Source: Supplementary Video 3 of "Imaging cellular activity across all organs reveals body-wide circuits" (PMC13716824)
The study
The authors develop a method (WHOLISTIC) to record calcium activity in cells of nearly all organs of a living, transparent young zebrafish at once, using a calcium sensor expressed in almost all cells, fast confocal microscopy, image registration and cell segmentation.

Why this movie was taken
It shows raw recordings of the gut region, before motion correction. The fish is 7 days post-fertilization, Tg(ubi:tTA; TRE:GCaMP7f), so nearly every cell carries GCaMP7f, which is brighter when intracellular calcium rises. Single channel, shown in a dark purple to yellow colour scale (brighter colours appear to mean more fluorescence). Sagittal view, one panel, 40x 1.15 NA water objective; the study's functional imaging used a spinning-disk confocal with fish embedded in agarose. Printed labels mark swim bladder, muscle, hindgut and skin epithelium. No stimulus is mentioned. Playback is about 50x real time; no clock is printed, and the frame interval is not given. The movie opens with a title card. Scale bar 50 µm.

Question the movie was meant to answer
How do the calcium signal and the position of the tissue behave over time in the gut and its surroundings?

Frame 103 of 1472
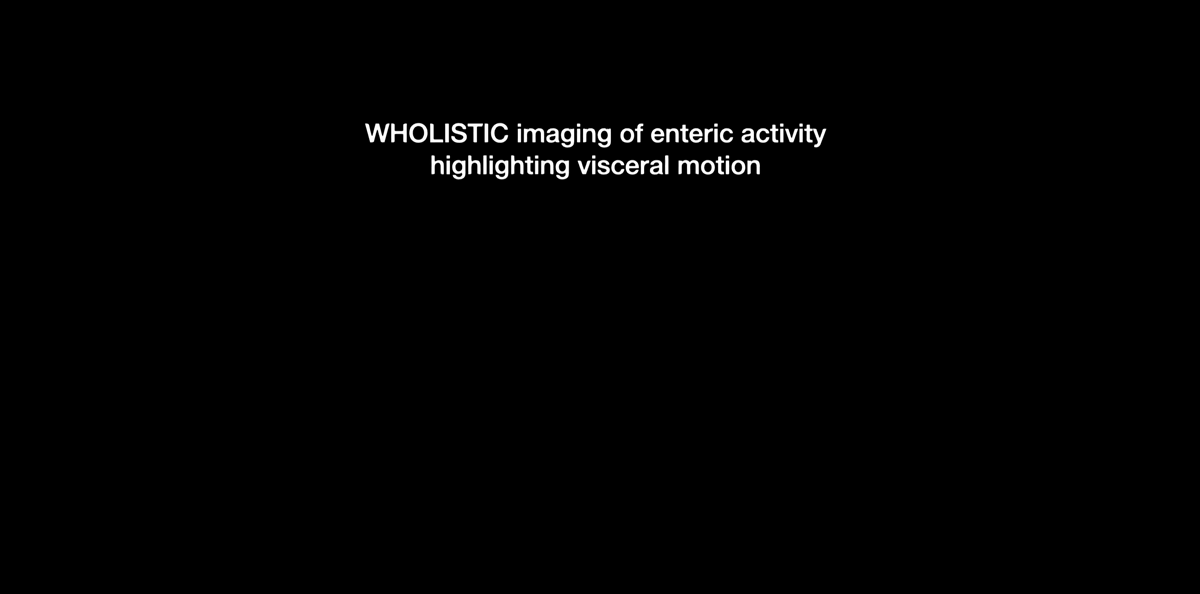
The gut of a 7-day-old zebrafish larva is a working muscular tube: an absorptive epithelium lines the lumen, circular and longitudinal smooth muscle wraps it, and enteric neurons lie against the muscle. In general, smooth muscle contracts when calcium enters the cytosol and drives myosin through calmodulin and myosin light-chain kinase. In 8-day larvae, other work imaged calcium events in circular muscle that move analward as gut contents are propelled. It also found weaker, regular movements travelling tailward one to two times per minute, with or without contents, which may be slow waves paced by interstitial cells of Cajal (PMC8821699). The hindgut moves contents toward the vent, beside the gas-filled swim bladder, striated trunk muscle and a thin skin epithelium.

Because nearly every cell carries GCaMP7f, the recording can report calcium in all these tissues together, and because it is not motion-corrected, it also keeps the displacement that contraction produces. The two are entangled: a cell can brighten because its calcium rises, or because moving tissue carries it into the focal plane or packs it more densely. Playback at about 50 times real time should make slow gut movements look quick.

The larva's state cannot yet be judged, since only the title card, announcing enteric activity and visceral motion, is on screen; no tissue, resting calcium level or gut posture is visible.

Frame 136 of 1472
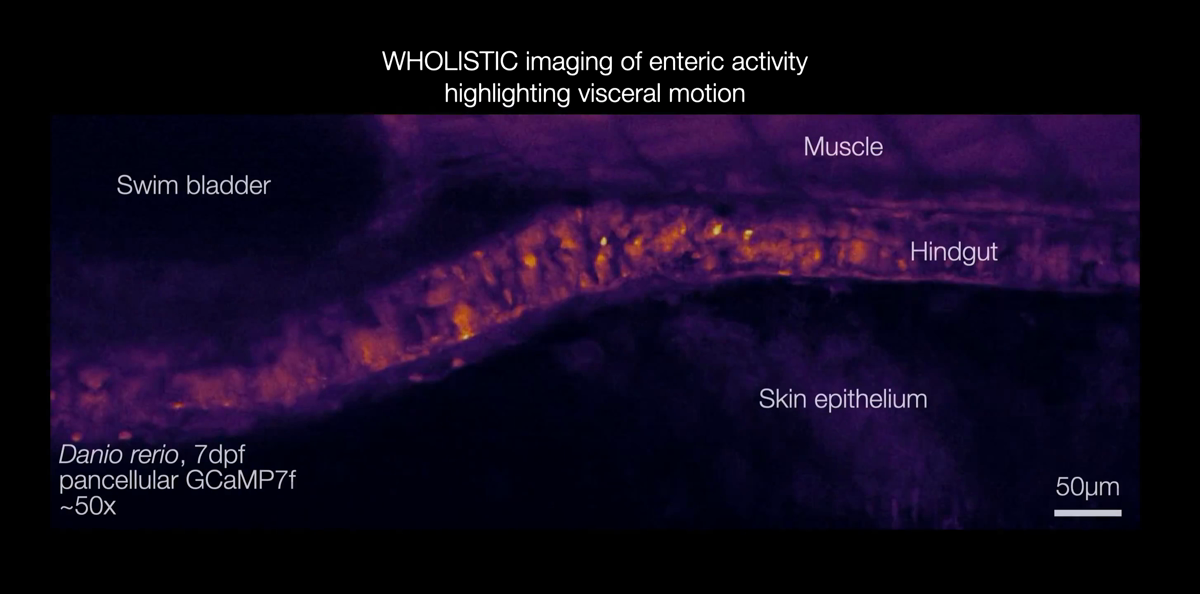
The hindgut comes into view as the most strongly fluorescent tissue here, a gently arched tube roughly 50 µm across running beneath the swim bladder and trunk muscle. Its wall is a patchwork of moderately bright cells, many elongated across the tube as expected of columnar epithelium, with a few much brighter cells scattered along the arch and lower wall. Those cells may hold high calcium, and some could be enteroendocrine cells, which are excitable. One moment cannot separate calcium from uneven GCaMP7f expression, which is common with tTA/TRE drivers. A thin bright line along the lower edge is probably smooth muscle or the outer covering of the gut.

The trunk muscle is evenly dim, its segments parted by oblique dark bands, with no sign of a contraction. The gas-filled swim bladder is dark, and the skin gives only faint patches. The overall brightening is the video's fade-in; the gut shows no clear displacement yet, so this posture serves as the reference.

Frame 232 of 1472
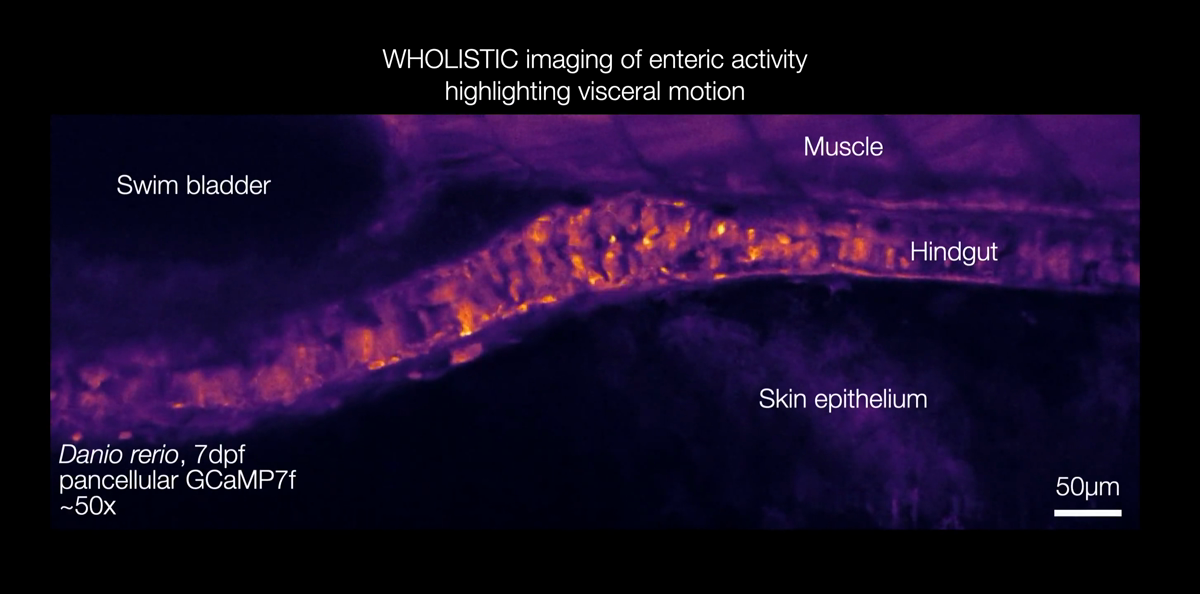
The hindgut passes from quiet to mechanically active. At first its wall stays almost still while single epithelial cells fire: two neighbours in the arch light up strongly, one fades while the other stays bright, and both are dim by the end. With surrounding cells holding position, these are most likely real calcium transients, perhaps in enteroendocrine cells. Other small cells stay bright throughout, so high expression or sustained calcium remains possible for them. One skin cell, about 20 µm across, also brightens and fades, probably a keratinocyte transient.

Shortly before the gut moves, the whole gut loses its fine detail for a single moment (frame 223) and regains it at once, while a few trunk fibres beside the swim bladder brighten slightly just afterwards. This is probably a brief body twitch that carried the tissue out of focus, not a loss of calcium. The gut then changes shape: the arch swells against the tissue above and the segment just tailward narrows. Thin elongated patches brighten along both edges, especially the lower wall, where smooth muscle would lie. This fits calcium-driven contraction displacing contents into a relaxed neighbouring segment, though tissue shifting into focus could contribute. The trunk muscle shows no whole-field burst, so the swelling itself is local to the gut; whether the twitch helped to start it, and which way it will travel, is not yet clear.

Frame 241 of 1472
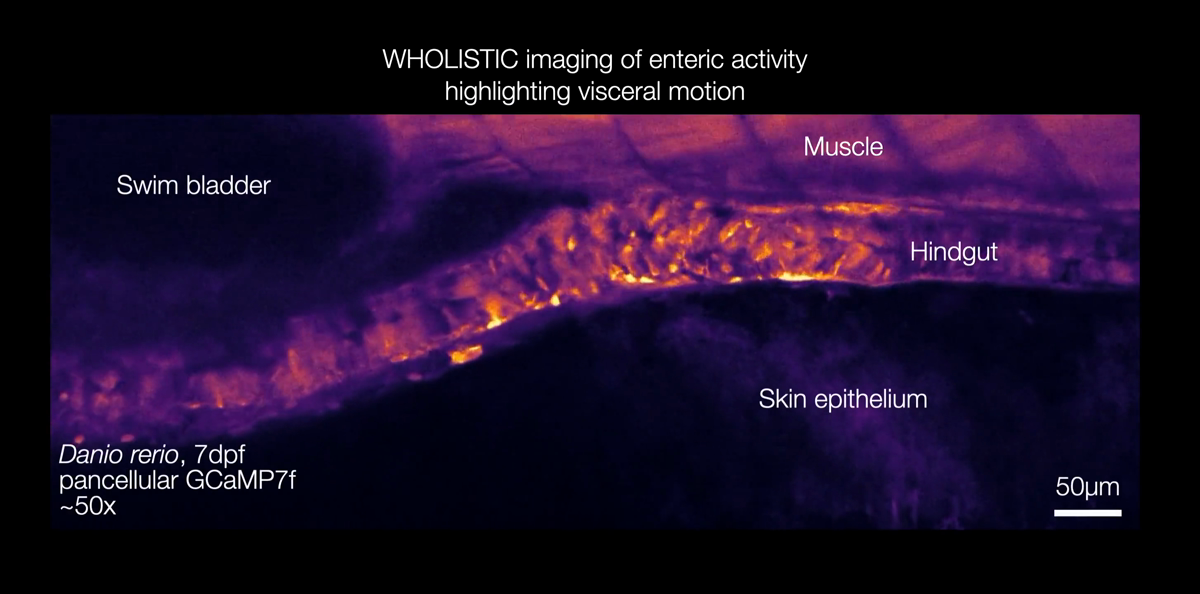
The trunk muscle fires as a unit while the gut's swelling moves toward the vent. All visible muscle segments jump to very high GCaMP7f fluorescence almost together, then dim progressively but stay above their starting level. In striated muscle, motor neuron firing triggers calcium release from the sarcoplasmic reticulum, so this is probably an attempted swim in the restrained fish. The boundaries between segments barely shift, which favours calcium over motion. The slower fall would reflect calcium reuptake and sensor decay. The brief glow at the swim bladder margin is probably spilled muscle light.

The segment that was narrow just tailward of the arch now widens and its lower wall bows outward, while the gut nearest the vent keeps its shape. This supports contents moving tailward into a relaxed segment. The swelling began before the muscle burst, so the burst did not start it. Elongated patches brighten on both walls of the widened segment, perhaps smooth muscle with raised calcium, though stretch or focus shift remains possible; no clear constriction is visible behind it.

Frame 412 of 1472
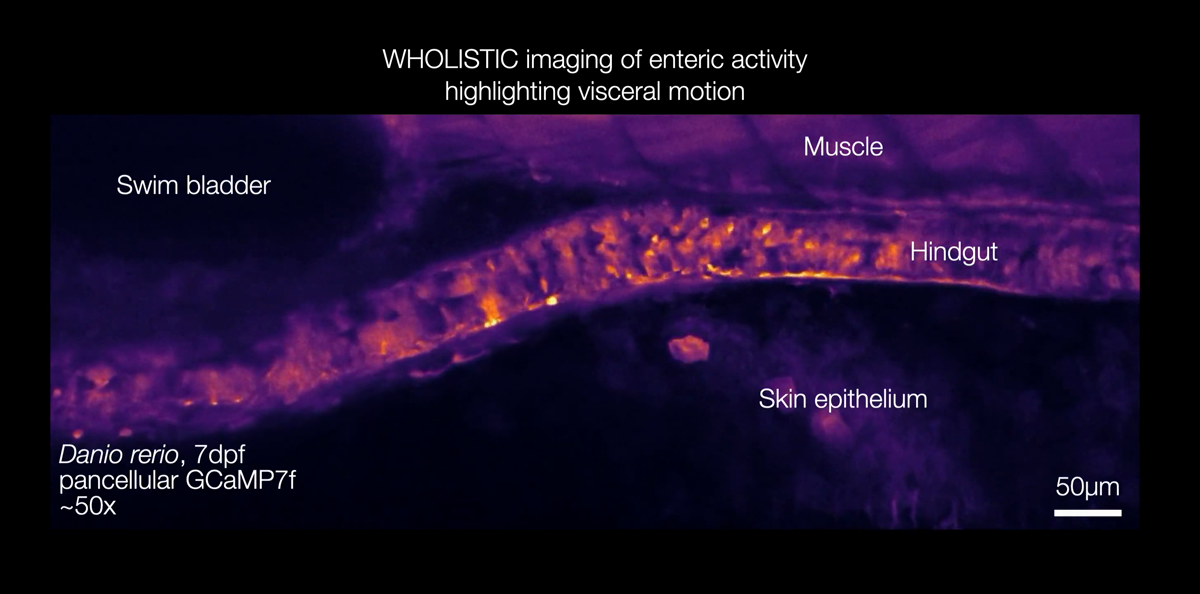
The hindgut sends three successive contraction waves toward the vent. The swelling that began before the trunk burst keeps moving: upper- and lower-wall brightness passes along the widened segment and reaches the vent-ward gut by about frame 260, so contents were probably being pushed tailward. Next, the lower wall headward of the arch lights and the arch bulges. A thin, intensely fluorescent strand then spans the arch from wall to wall, with a fainter one beside it. Its course around the tube suggests circular smooth muscle at high calcium: circular muscle cells in the larval gut are ribbon-shaped and wrap it at right angles to its axis (PMC8821699). A nerve process or interstitial cell remains possible. The columnar epithelial pattern blurs at that moment, so movement also brought the outer wall into focus. The tube then indents just tailward of the crest, and a fainter bulge continues toward the vent.

The third wave is stronger. From about frame 376 the crest lights and swells, the segment beyond widens while its lower wall glows, and both walls of the vent-ward segment then bow outward before recovering. It covers roughly 330 µm in about 20 frames.

The trunk muscle returns near its resting level early and stays there, so the later waves need no sustained body-muscle activity. During the third wave one skin cell about 30 µm across lights up and stays bright, with a fainter one farther away, probably independent keratinocyte calcium transients.

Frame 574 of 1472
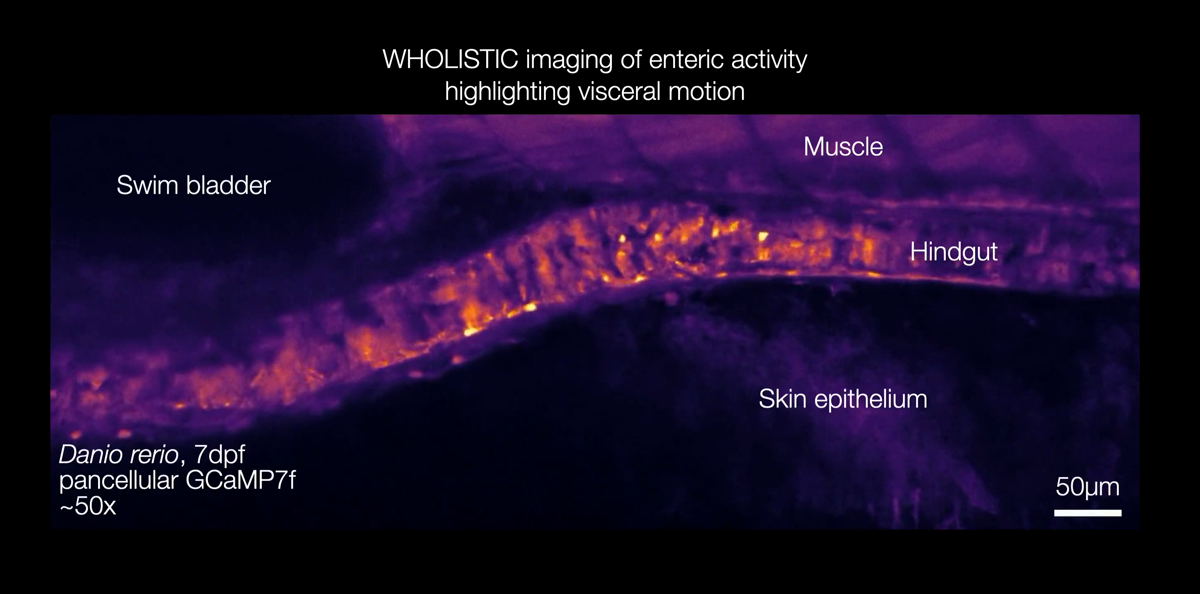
The hindgut sends two more contraction waves tailward, with single-cell firing between and after them. Just before the first, the whole field blurs for a moment while trunk fibres beside the swim bladder brighten and fade, with the rest of the trunk muscle quiet. This is probably a small, local twitch rather than a whole-body swim attempt. The slope headward of the arch then narrows as its upper wall dips, and the cross-strand at the crest lights in the same place as before, with finer strands tailward of it. These are probably smooth muscle, perhaps with enteric nerve processes, at high calcium, although movement must also have brought this outer layer into focus. Strands then appear farther tailward, and the vent-ward lower wall bows out by a few micrometres before the tube settles.

About 75 frames later the crest lights again, the segment tailward of it narrows, and the upper wall beyond brightens as the vent-ward lower wall bows outward. The cross-strand does not flare this time, and the trunk muscle stays quiet, so a wave needs neither.

Between waves, with the wall nearly still, one columnar cell headward flashes and fades, a convincing calcium transient. A small cell on the lower wall, bright at first, dims and later brightens again with a neighbour; it may be an enteric neuron or muscle cell firing repeatedly. The skin cell fades as its farther neighbour peaks and then fades too, so their transients are staggered.

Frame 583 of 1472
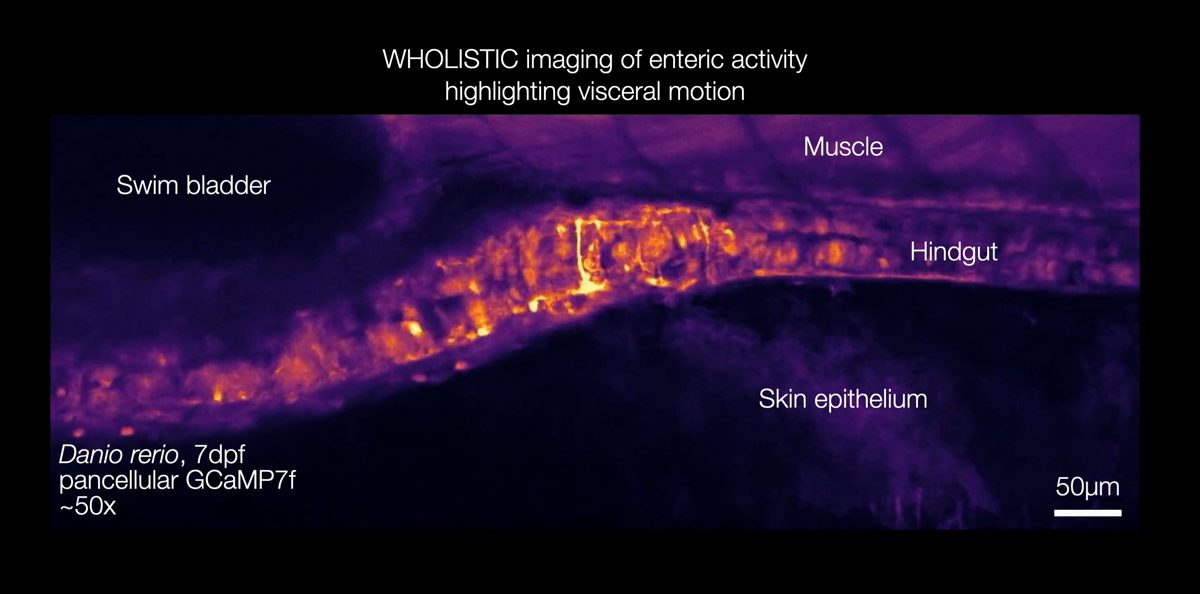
The hindgut starts another contractile episode, and its active zone shifts tailward along the arch. Bright, netlike strands first replace the columnar epithelial pattern on the headward shoulder. As the epithelial pattern partly returns there, curved strands and the upper wall brighten over the crest, which swells while the segment just tailward looks narrower. This fits a short contraction wave, though movement through the focal plane could also make the strands appear in sequence.

One structure stands out: a broad, body-like base on the lower wall brightens first, then a strand crosses the tube and joins another along the upper wall. It stays bright as the headward mesh fades, so calcium is probably high in it. It resembles the earlier cross-strand and may be the same cell; its branching shape makes an enteric neuron or interstitial cell at least as plausible as the circular muscle I favoured. Its upper end shifts tailward while its base barely moves, suggesting that the wall shears. The trunk muscle stays quiet, so this is again gut-driven.

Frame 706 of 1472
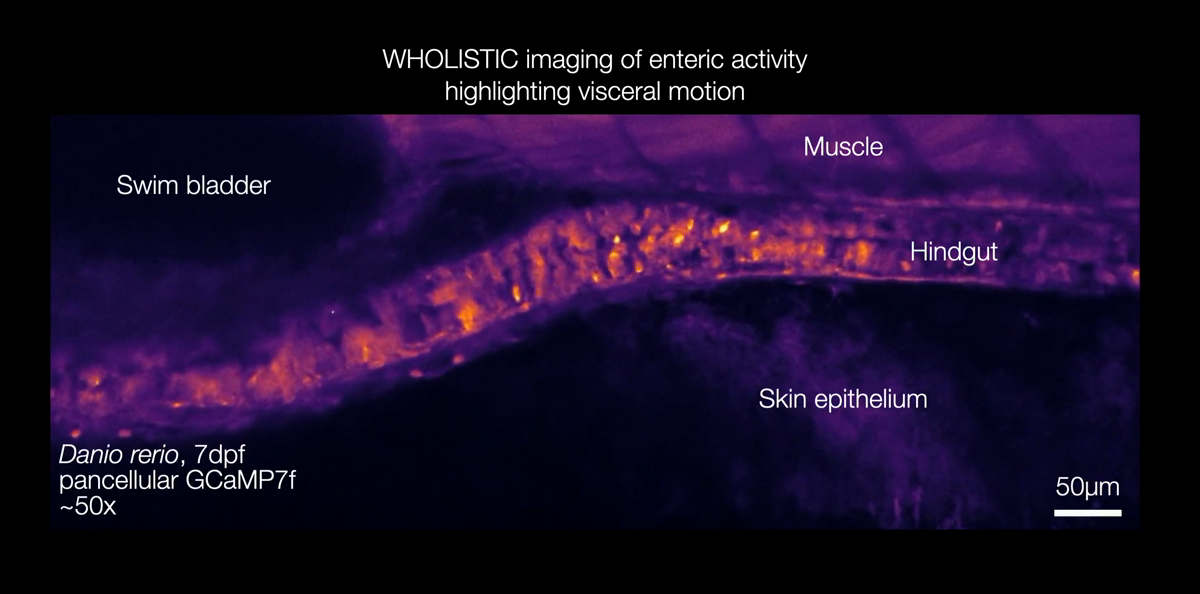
The hindgut carries its contraction tailward, relaxes, and then runs a much weaker wave. At first the crest is swollen and the tube is pinched just beyond it, where the lower wall glows strongly. The next segment then widens while lower-wall brightness extends toward the vent, which fits muscle squeezing contents into relaxed gut. As the arch slims and the columnar epithelial pattern reappears, the cross-strand remains lit, thinner and dimmer, before fading. Its persistence after the epithelium is back in view favours lingering calcium in that cell over focus shift alone, though its identity stays open.

About 70 frames after the first contraction began, the lower wall headward of the strand's former base lights, then the base itself and the upper wall at the crest, which bulges slightly; the upper wall farther tailward brightens faintly last. No bright cross-strand or clear squeeze appears. This is probably the next wave with too little muscle calcium to deform the gut much. Other work in larvae describes similar weak movements travelling tailward with little detectable calcium in circular muscle (PMC8821699).

A small round cell in the crest, a headward epithelial patch and a slender epithelial cell brighten at different times, so these cells do not share one rhythm. One skin cell brightens modestly and fades; the trunk muscle stays quiet.

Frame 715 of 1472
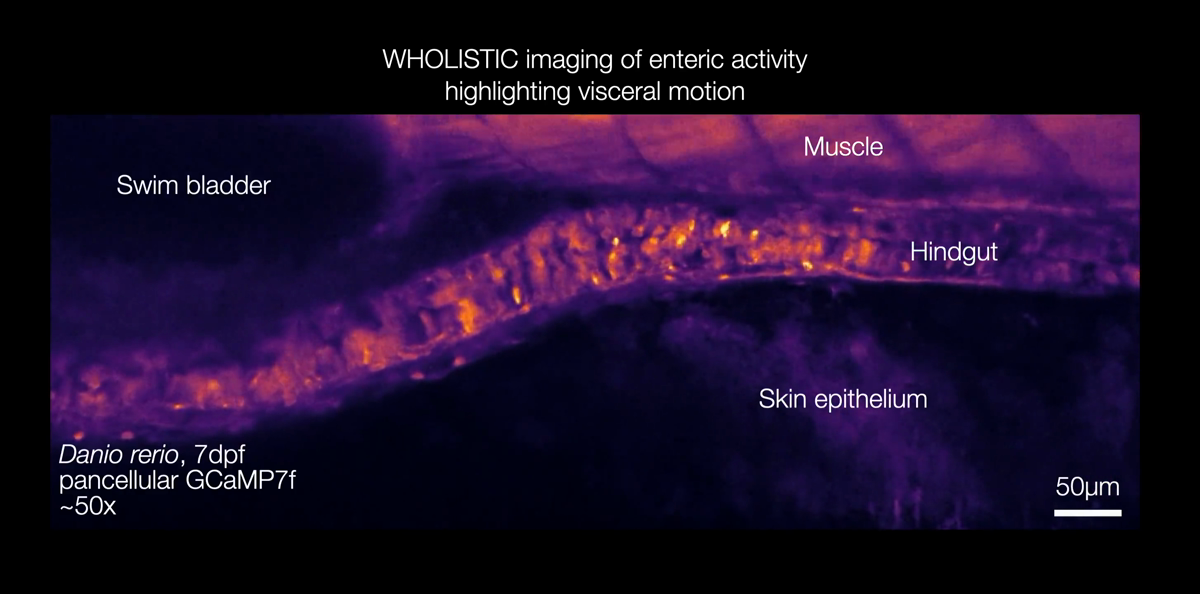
The trunk muscle fires a second whole-field burst while the hindgut stays quiet. All visible segments brighten together from near rest to very high GCaMP7f fluorescence, then dim smoothly but remain above baseline. This shared onset fits motor neurons driving sarcoplasmic reticulum calcium release along the trunk, probably another attempted swim. Segment boundaries barely move, so calcium, not displacement, explains the flash; any twitch may have been too brief to catch. At 50 times playback the decline probably lasts seconds, longer than a single release usually takes to clear, so slow calcium removal or weaker repeated firing may add to the sensor decay I invoked earlier.

The gut keeps its width, posture and epithelial pattern throughout. It contracted earlier without trunk activity, and now the trunk fires without an immediate gut contraction, so the two can act independently. Only small gut spots change: one near the lower wall tailward of the crest and one on the upper wall brighten, probably local cell transients.

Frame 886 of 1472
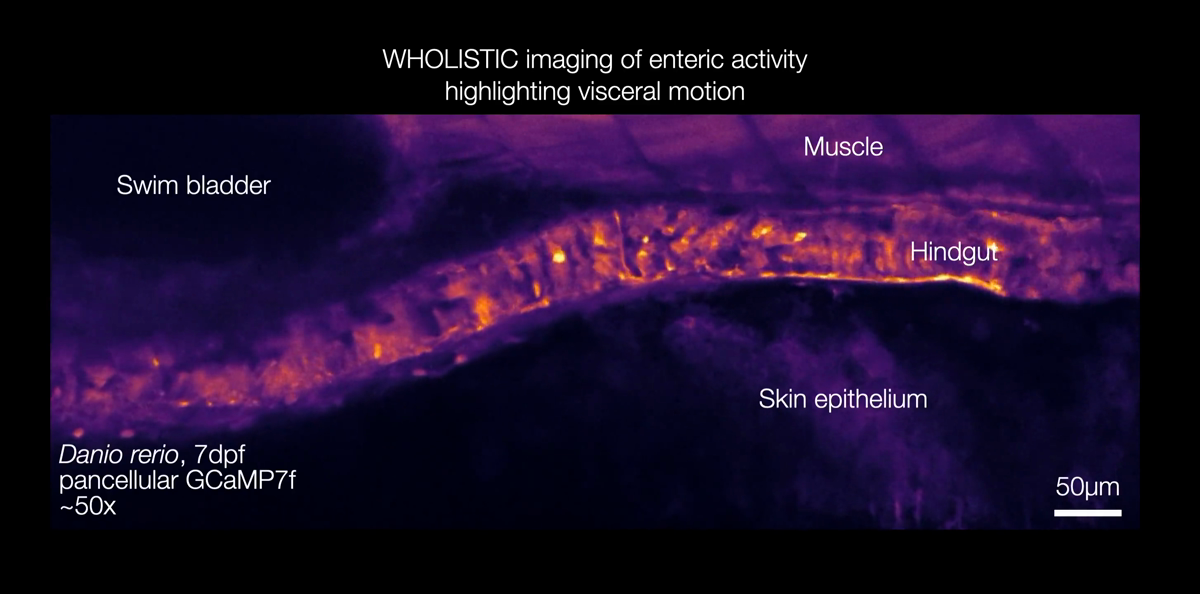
The hindgut runs three contraction waves tailward, about 65 frames apart. The first begins some 15-20 frames after the trunk burst: strands and compact cells become very bright just tailward of the crest, the lower wall there lights up, and the bulge moves on toward the vent. The normal epithelial pattern then returns as trunk muscle nears rest. The burst could have helped, but waves were already recurring at about this interval, so a contraction was due anyway.

In the second wave the lower wall and a compact cell at the crest brighten first. A long stretch of lower wall tailward then lights, the upper wall beyond brightens, and the vent-ward segment bows outward by about 6 µm. In the third, the crest swells, the cross-strand flares in its usual place, and lower-wall brightness intensifies over more than 150 µm as the vent-ward segment widens again. The long bright course along the gut favours calcium in longitudinal smooth muscle, or possibly an enteric nerve bundle. Widening ahead of the brightness fits contents entering relaxed gut, though a focus shift could contribute.

During the second wave, trunk fibres beside the swim bladder brighten alone for a moment while the rest of the trunk stays quiet, so trunk muscle can also be recruited locally. Small epithelial cells flash separately. A skin cell just below the crest and another near the vent-ward gut brighten and fade, and a ring-like cell about 10 µm across flares later without gut movement there, probably local calcium transients.

